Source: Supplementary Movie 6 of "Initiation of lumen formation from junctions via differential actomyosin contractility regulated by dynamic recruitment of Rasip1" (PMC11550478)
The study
The authors film endothelial cells of living, anaesthetised zebrafish embryos as the dorsal longitudinal anastomotic vessel forms, to learn how junctional and apical compartments are set up and maintained, and what Rasip1, a regulator of Rho GTPase signalling, does in this.

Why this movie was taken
It follows separate pools of the junction protein Cdh5 (VE-cadherin) in a rasip1 (ubs28) null mutant, imaged from 32 hours post-fertilization; a matching movie shows wild type. Cdh5 is tagged with photoconvertible mClavGR2. A 405 nm laser, applied within a hand-drawn region covering about half of the boundary of an apical compartment between a stalk cell and a tip cell, converts the tag. Green is unconverted Cdh5, including any newly added; magenta is converted Cdh5; overlap looks white. Single panel, confocal. The printed clock runs from -10 s, before conversion, to 270 s. No scale bar is visible in the frames supplied.

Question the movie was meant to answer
After conversion, how do the converted and unconverted Cdh5 pools change in position and intensity over time, inside and outside the converted region?

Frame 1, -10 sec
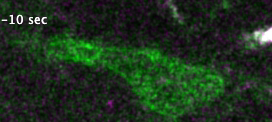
Endothelial cells of the zebrafish dorsal longitudinal anastomotic vessel are linking up here, a tip cell meeting a stalk cell through VE-cadherin (Cdh5). Cdh5 molecules on facing membranes bind each other and couple through catenins to actin. In wild-type vessels, such contacts typically mature into junctional rings, with Cdh5 cleared from the enclosed membrane, which becomes apical and can line a lumen. Rasip1, acting through Rho-family GTPase signalling, supports this separation, and this embryo lacks it; in earlier work about half of the anastomoses in this mutant kept VE-cadherin inside the ring (PMC8380458).

Before the 405 nm pulse, essentially all detectable Cdh5 is unconverted, with only scattered specks in the converted channel. The bright object at the far edge already gives both signals, so it is not photoconverted Cdh5. Cdh5 occupies a narrow stretch that broadens into a large patch. The narrow part has a brighter, roughly ring-like outline, but across the broad part the interior carries at least three-quarters of the rim's signal, with only patchy enrichment at the rim. That fits poor exclusion of Cdh5 from the apical compartment. Noise adds to the grain but cannot supply this average level, though out-of-focus membrane could add to it.

Converting about half of the boundary will mark the resident Cdh5 there, showing whether it stays, spreads or disappears, and whether unconverted Cdh5 moves in.

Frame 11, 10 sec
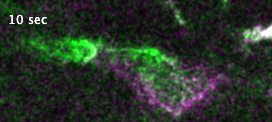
The 405 nm pulse has split Cdh5 into two traceable pools. Converted Cdh5 now marks the lower and far boundary of the broad compartment, where unconverted signal has largely gone. The opposite boundary and the narrow ring keep mainly unconverted Cdh5, with only about a tenth of the upper border's signal converted. The converted pool follows the rim as an angular, fairly continuous line, but this mostly shows where the laser was drawn: with both pools added together, the membrane inside carries about as much Cdh5 as the rim. The interior already holds a mixture of both pools, consistent with Cdh5 that is incompletely excluded from the apical membrane in this mutant, whether it was partly converted there or moved in within seconds.

Unconverted Cdh5 also looks much brighter in the ring and along the upper border, by about 1.7 and 1.9 times. New synthesis cannot explain this within 20 seconds; a focus shift or stray 405 nm light reactivating dark fluorophores is more likely than fast recruitment. The mixed signal on the ring's edge facing the compartment could be converted Cdh5 that diffused there, but light spilling past the drawn region would look the same. This is effectively the starting distribution for judging later exchange.

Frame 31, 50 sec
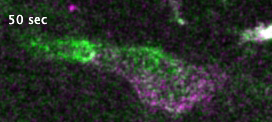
Converted Cdh5 is mostly staying where it was marked, while the first signs of mixing appear. Its rim line looks more broken at 50 seconds than at 10, and is strongest at the lower tip, but the amount of converted Cdh5 on the lower rim and in the neighbouring interior is within about 5% of the starting level. The patches therefore do not show Cdh5 draining from the junction into apical membrane; local rearrangement, a small tilt or focus change, and noise would all break the line without moving much protein.

On the opposite border, concentrated unconverted Cdh5 weakens steadily and spreads into a broader mesh, losing about 30% between 10 and 50 seconds against about 20% in the ring. Bleaching, or fading of fluorophores revived by the pulse, probably explains the shared part; the excess could be Cdh5 leaving laterally. The converted share of that border rises only slightly, to about a sixth, and unconverted Cdh5 has not visibly refilled the converted rim. The ring stays mostly unconverted, with faint converted signal now reaching beyond its mixed edge.

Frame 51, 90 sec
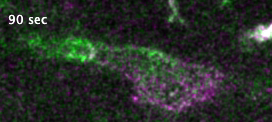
The two Cdh5 pools are beginning to mix within the compartment. Unconverted Cdh5 along the upper border has fallen to about half its level at 10 seconds, faster than the ring's, while converted Cdh5 there rises from about a tenth to over a quarter of the signal. The centres of the two pools have drawn about 30% closer. Lateral diffusion through the enclosed membrane or along the junction would do this, and bleaching alone cannot raise the converted signal.

At 70 seconds the lower rim is a thin arc carrying both pools, which could reflect incoming unconverted Cdh5 or incomplete conversion; by 90 seconds it is patchy, while the upper border sharpens into a narrow line. Such swings in sharpness are probably focus or tilt. Both pools also still occupy the enclosed membrane, as expected if apical clearance is poor without Rasip1.

The neighbouring ring dims, but its centre dims more than its outline, so it now reads as a clearer ring. It has also gained a little converted signal beyond its mixed edge, so limited exchange with the compartment is possible, though the ring remains mostly unconverted.

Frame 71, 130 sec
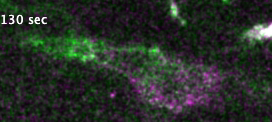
Converted Cdh5 is still richest in the half where it was marked, so after two minutes the two pools have mixed only partly. It lines the lower rim as an uneven arc at 110 seconds, then appears as broader clumps at 130 seconds; this border has alternated that way before, so focus or small movements could explain it. Unconverted Cdh5 still dominates the upper interior, but converted Cdh5 holds at about a quarter of the upper border's signal. Both pools remain across the interior, still consistent with poor apical exclusion without Rasip1.

A bright converted punctum sits at the rim's lower corner at 90 and 110 seconds. By 130 seconds it is gone from there, and a similar one lies outside the compartment. If it is the same object, it could be an endocytic vesicle carrying Cdh5 away or a tip of protruding membrane, but one step cannot establish identity, and similar specks appear away from the vessel in other frames.

Unconverted Cdh5 forms a clearer line from the ring to a bright focus on the upper border that has kept its place since the pulse. The lower rim gains no obvious unconverted signal, yet it has lost far less than the upper border or the ring, so slow resupply may be offsetting bleaching there.

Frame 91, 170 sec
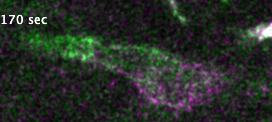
Cdh5 remains split between the compartment's junctional border and the membrane it encloses, and its two pools continue to mix slowly. Converted Cdh5 draws a thin lower arc again at 150 seconds, then breaks into weaker patches by 170 seconds, while both pools still speckle the interior. Focus could lower the rim's contrast, and this arc has recovered before. The total converted signal has changed little since the pulse, so the marked Cdh5 is mainly being redistributed rather than lost.

The unconverted focus on the upper border dims by about a third but stays in the same place and still stands out from the border beside it, so it is a lasting local accumulation, perhaps a junctional cluster or a membrane fold. The converted punctum outside the compartment stays roughly in place and weaker at 150 seconds; by 170 seconds only a fainter speck lies some way off. Its identity is lost, and it gives no evidence of continued transport away.

The neighbouring ring keeps mainly unconverted Cdh5, with a minor converted share that now extends well past the edge facing the compartment. Mixed signal along the lower neck was already present, so it does not mark a route of exchange.

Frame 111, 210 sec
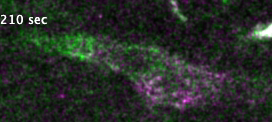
Converted Cdh5 is still most abundant in the marked half of the apical compartment, but the two pools now overlap much more than at the start. Their centres have drawn about 40% closer, and converted Cdh5 makes up about a third of the upper border's signal. A patch of converted Cdh5 near the lower rim brightens at 190 seconds and remains in nearly the same place at 210 seconds. Nearly the same stretch was bright at 110 seconds, so it is a recurring bright site rather than a new cluster. Little new converted protein is expected without another 405 nm pulse, so a real gain there would come from Cdh5 already marked; a membrane fold or focus change could also produce it.

The lower arc becomes patchy again while mixed clumps appear just inside it. That remains consistent with weak junction-apical separation without Rasip1, but the clumps are new in one frame and do not demonstrate inward movement. Unconverted Cdh5 thins along the upper border to a short segment around its fixed focus, while the neighbouring ring stays mostly unconverted. On the far rim, unconverted signal has held level since the pulse while it fell by about 40% in the ring, which suggests unconverted Cdh5 is arriving there slowly. Neither pool has replaced the other, but exchange within the compartment is clearly under way.

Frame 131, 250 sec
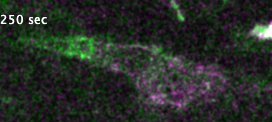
Converted Cdh5 is continuing to reach the border opposite the marked half. This is a gradual rise rather than a sudden arrival: its signal on the upper border has about doubled since the pulse and now makes up around two-fifths of that border. The mixture is scattered at 230 seconds and draws into a thin line of both pools by 250, ending at the small unconverted focus. Lateral diffusion through the enclosed membrane or along the junction could bring converted Cdh5 there. The thin line itself appears in one frame and may reflect sharper focus, but the gain beneath it does not rest on that frame.

The converted patch near the lower rim disperses into a broader band by 230 seconds and separate patches by 250, so it gives little support for stable clustering or endocytosis. Both pools still occupy the interior. The neighbouring ring keeps a mostly unconverted outline around a darker centre, as it has since about 70 seconds, so its Cdh5 looks better segregated than the compartment's. About a quarter of its signal is now converted, more than just after the pulse, so it is not fully isolated.

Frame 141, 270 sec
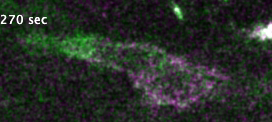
Converted Cdh5 now contributes to both sides of the compartment's junctional border, completing a slow mixing of the two pools that has run since the pulse. Their centres lie about 60% closer than at 10 seconds, and the two pools now have broadly similar distributions across the compartment. The mixed line on the upper border persists as a beaded border, richer in converted Cdh5, while its unconverted focus is lost. Because converted signal there has risen in absolute terms, bleaching of unconverted Cdh5 cannot be the whole explanation; lateral movement along the junction or through the enclosed membrane is likelier.

The focus may have changed slightly in this last frame, because the neighbouring ring blurs into a diffuse, still mostly unconverted patch and loses the darker centre it had kept for about three minutes. The lower arc returns with both pools. The far rim holds somewhat more unconverted Cdh5 than just after the pulse, a modest refilling against general fading. The interior remains speckled with both pools, though it is darker relative to the rim than before. After 270 seconds, Cdh5 still occupies border and enclosed membrane together, consistent with poor apical clearance without Rasip1. Only the wild-type movie can show how far this departs from normal.

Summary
VE-cadherin (Cdh5) bonds endothelial cells and couples them to actin. In wild-type vessels it is known to clear from membrane enclosed by junctions, making an apical surface; Rasip1 supports this (PMC8380458). In this mutant, Cdh5 begins (-10 s) as a narrow, ring-like junction beside a broad compartment whose interior carries about three-quarters of the rim's signal; in the matching wild-type movie the interior carries about two-fifths. By 10 s the pulse has marked resident Cdh5 along the lower and far border, leaving mainly unconverted protein opposite and in the ring. From 50 to 270 s the two pools mix gradually. Total converted signal stays nearly constant, but it falls by about a fifth on the lower rim and about doubles on the upper border. The lower arc's swings between line and patches are probably focus, tilt or noise. By 270 s both pools share the rim and the enclosed membrane.

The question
Largely answered for position, less so for mechanism. Inside the converted region, the converted pool dims modestly and keeps its place (10-270 s). Unconverted Cdh5 there stays nearly level or recovers slightly on the far rim, while unconverted signal overall falls by about a third, which points to slow resupply. Outside the region, unconverted Cdh5 on the upper border falls to about a third, more than in the ring, and converted Cdh5 rises from about a tenth to two-fifths of the signal, a rise already visible by 90 s. The ring brightens after the pulse, later dims, and ends about a quarter converted. Both pools occupy the interior throughout. Lateral diffusion is the simplest reading, but bleaching, focus and incomplete conversion prevent separating junctional from apical routes or new delivery. In the wild-type movie the pools also mix, at least as quickly over a structure of unknown relative size, so mixing itself is not the mutant effect; the filled interior is the clearer difference, from one embryo each.

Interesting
First, the neighbouring ring stays about three-quarters unconverted despite adjoining the marked compartment, though converted Cdh5 does spread past its facing edge. Exchange between the two may be slower than within the compartment. Confidence is moderate, because stray light marked the ring's edge; converting the ring itself and following both pools for longer, in three dimensions, would test it.

Second, unconverted Cdh5 in the ring brightens about 1.7 times after the pulse, too fast for new synthesis. Unconverted regions of the wild-type ring also brighten, by about 1.2 times, so loss of Rasip1 is not needed. Light-driven fluorophore recovery or refocusing is likelier than recruitment from nearby membrane. Confidence in the brightening is high, in its cause low; fixed embryos given the same pulse would show whether living transport is needed.

Third, bright converted-channel puncta lie outside the compartment, but a similar one was there at -10 s and others come and go away from the vessel. The punctum at 130 s may therefore be unrelated to Cdh5 uptake, perhaps autofluorescent material or noise. Confidence in endocytosis is low; imaging with an endosome marker, alongside unconverted and tag-free controls, would test it.

